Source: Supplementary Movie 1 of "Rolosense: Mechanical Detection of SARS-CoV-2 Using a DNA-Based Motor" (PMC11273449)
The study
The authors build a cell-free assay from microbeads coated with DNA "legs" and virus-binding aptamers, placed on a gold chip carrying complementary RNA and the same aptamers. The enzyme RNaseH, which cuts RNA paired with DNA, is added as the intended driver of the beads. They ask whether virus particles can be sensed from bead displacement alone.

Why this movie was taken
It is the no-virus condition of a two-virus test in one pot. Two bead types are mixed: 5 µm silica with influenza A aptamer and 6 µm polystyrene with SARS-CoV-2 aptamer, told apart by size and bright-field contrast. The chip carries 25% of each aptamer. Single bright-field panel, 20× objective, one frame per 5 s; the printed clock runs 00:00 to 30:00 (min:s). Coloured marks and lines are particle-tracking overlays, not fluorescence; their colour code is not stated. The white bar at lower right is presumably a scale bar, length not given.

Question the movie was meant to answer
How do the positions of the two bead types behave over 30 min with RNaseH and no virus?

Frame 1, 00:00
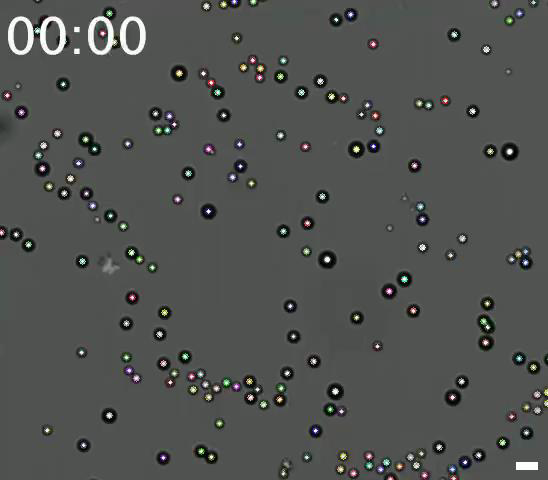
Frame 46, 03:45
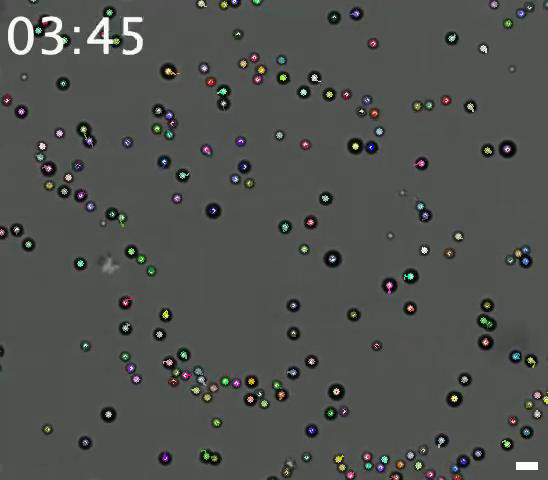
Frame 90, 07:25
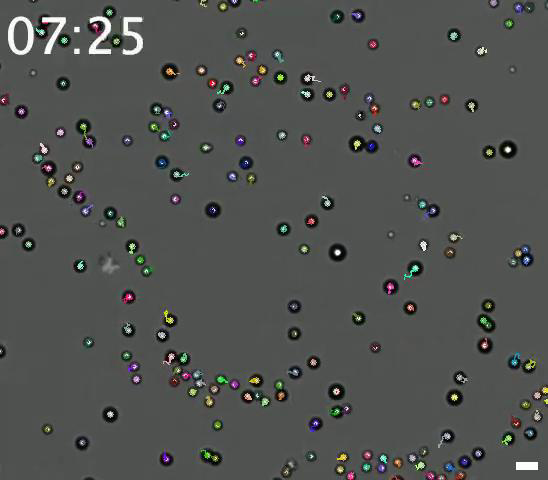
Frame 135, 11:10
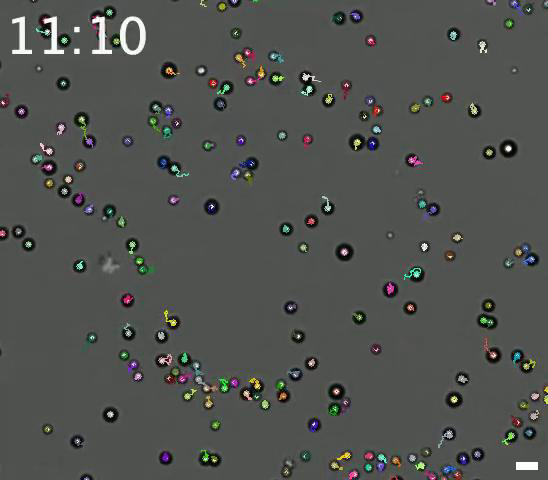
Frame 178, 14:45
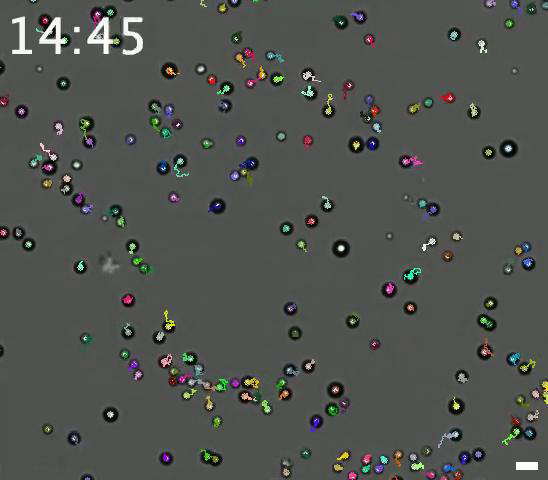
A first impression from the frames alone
Virus-free arrest builds up mainly in the presumed SARS-CoV-2 bead type. The interval counts in the notes show held dark-ringed beads rising from about a tenth to nearly half, while held small beads rise only modestly. Most had travelled first, so this is arrest after motion. No virus is present, so aptamer-virus bridging should not explain it. Candidates (inference) are more leg contacts per larger bead, nonspecific adhesion of polystyrene, aptamer-chip interactions, or local RNA loss. Final net travel is nevertheless similar for both types, so an end-point readout would miss a type-specific drift toward stalling.

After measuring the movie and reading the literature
Virus-free polystyrene beads gradually stop; silica beads mostly don't
In the one virus-free recording, 20 of 53 larger polystyrene DNA-motor beads were held still in the last five minutes (3 of 53 at the start) against 12 of 70 silica beads (3 of 70 at the start), although both types ended about equally far from where they began; the cause is untested.

The claim was that, without virus, dark-ringed beads progressively stop while small beads mostly keep moving. In this movie it holds, but it rests on one field, and the tests that would name the cause (aptamer swap, bare chip, replicate, fresh enzyme) cannot be run on these files.

The supplement identifies dark-rimmed beads as the 6 µm polystyrene SARS-CoV-2 motors. I re-tracked all beads from their rings, ignoring the overlay; the result retraces the authors' trails. Held dark beads rise from 3 to 20 of 53, small ones from 3 to 12 of 70. Without a threshold, the typical five-minute excursion of dark beads falls from 0.79 to 0.29 µm while small beads stay near 0.6 µm (p=0.0008). Of the 20 late-held dark beads, 17 had first moved at least 2 µm. End-point displacement does not differ (4.0 versus 4.4 µm, p=0.25): dark beads start faster and stop more.

Holds are reversible: 14 dark and 11 small restarts. Dark beads enter holds more often (31/212 versus 20/315 windows) and leave at a similar rate. The rise therefore looks like relaxation to a partly held state; that is inference.

Several results weaken the claim. With strict thresholds the difference between the two rises is marginal (p about 0.08-0.09). The bottom half of the field shows little difference (29% versus 22% held), the top half a large one (68% versus 15%). Beads here travel farther than the paper's pooled means. In the influenza movie dark beads become more held (8 to 14 of 23), but so do small ones (4 to 7 of 10); in the SARS-CoV-2 movie non-target small beads go from 9 to 19 of 31. Arrest with time is thus common; its restriction to polystyrene is seen only here.

Global enzyme loss, crowding and drift are poor explanations, because small beads keep moving, and isolated and spatially matched dark beads show the effect. RNA self-depletion stays possible: holds begin nearer a bead's old track in both types, yet faster beads did not stall more. I favour reversible adhesion or multivalent contact, at about even odds. Size, material and aptamer differ together. An aptamer-3 smartphone run without virus shows no rise (11, 9, 11 of 47), weak evidence against the aptamer alone.

For this experiment the paper plots only end-point displacement, with no difference between types, but reports 11-18% virus-free stalling in single-type assays. The follow-up describes salt-dependent adhesion. What is left as new is the time course by bead type: a new case of a known kind.

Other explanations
1. RNA self-depletion (about 20%). For: dark beads start faster (0.79 versus 0.54 µm); hold onsets lie nearer the bead's old track than mobile times (dark 0.49 versus 0.91 µm, 61 onsets, p=0.014; small 0.63 versus 0.89, 44 onsets, p=0.014), though slowing before a hold biases this. Against: faster early beads did not stall more (dark held-late 0.59 versus 0.83 early); class predicts late mobility after early mobility is included (t=-2.8). No RNA image to test it.
2. Aptamer 3 to chip interaction (about 15%). Not separable here. Against, weakly: 11, 9, 11 of 47 held in the aptamer-3 smartphone movie; about 11% stalled at zero virus in Fig 2c(i). Other matrix and chip.
3. Local chip or field heterogeneity (about 10%). For: top half 68% versus bottom half 29% of dark beads held. Against: small beads in the top half do not slow (15%); matching to nearest small beads keeps the effect (p=0.003); no linear positional trend (p=0.47, 0.65).
4. Global RNaseH loss (<3%): small beads keep moving.
5. Crowding (<3%): isolated dark beads rise 6 to 48% (n=48).
6. Overlay, tracking or drift (<2%): independent tracks, visual checks.
7. Trace virus: unlikely, untested.

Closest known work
PMC11273449 (source, opened) is nearest: reports baseline virus-free stalling for single bead types and end-point displacement for this two-bead run. New here: stall time course split by bead type, in one field.
PMC12670994 Fuel-Free Rolosense (opened, passages only): aptamer beads incl. 6 µm polystyrene; partial adhesion in 1x PBS, sticking of uncoated silica, free/restricted switching, and virus-free displacement stable up to 4 h in breath condensate. Differs: no enzyme, and no silica-polystyrene comparison of arrest over time in the passages read.
PMC10891099 and PMC13046739 (abstracts in search only, not opened): other enzyme-driven motors.
Searches found no report of bead-type-specific virus-free arrest; many original DNA-motor papers are outside this open set.

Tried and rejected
First track filter discarded dark beads because spurious ring detections counted as collisions (41 dark); fixed in a check (53 dark), same trend. The first main-movie tracking run was killed and redone at every second frame. Position, crowding, spatial matching, early mobility and self-track revisit tested. Uniform slowing of mobile dark beads is not the main effect: mobile-only median Rg 0.80, 0.81, 0.83, 0.70, 0.66, 0.83 (a mid-run dip, then recovery). S2 rejected as support for type specificity. Several windows and thresholds tried, none fixed beforehand; all agree in direction, strict ones only marginal.

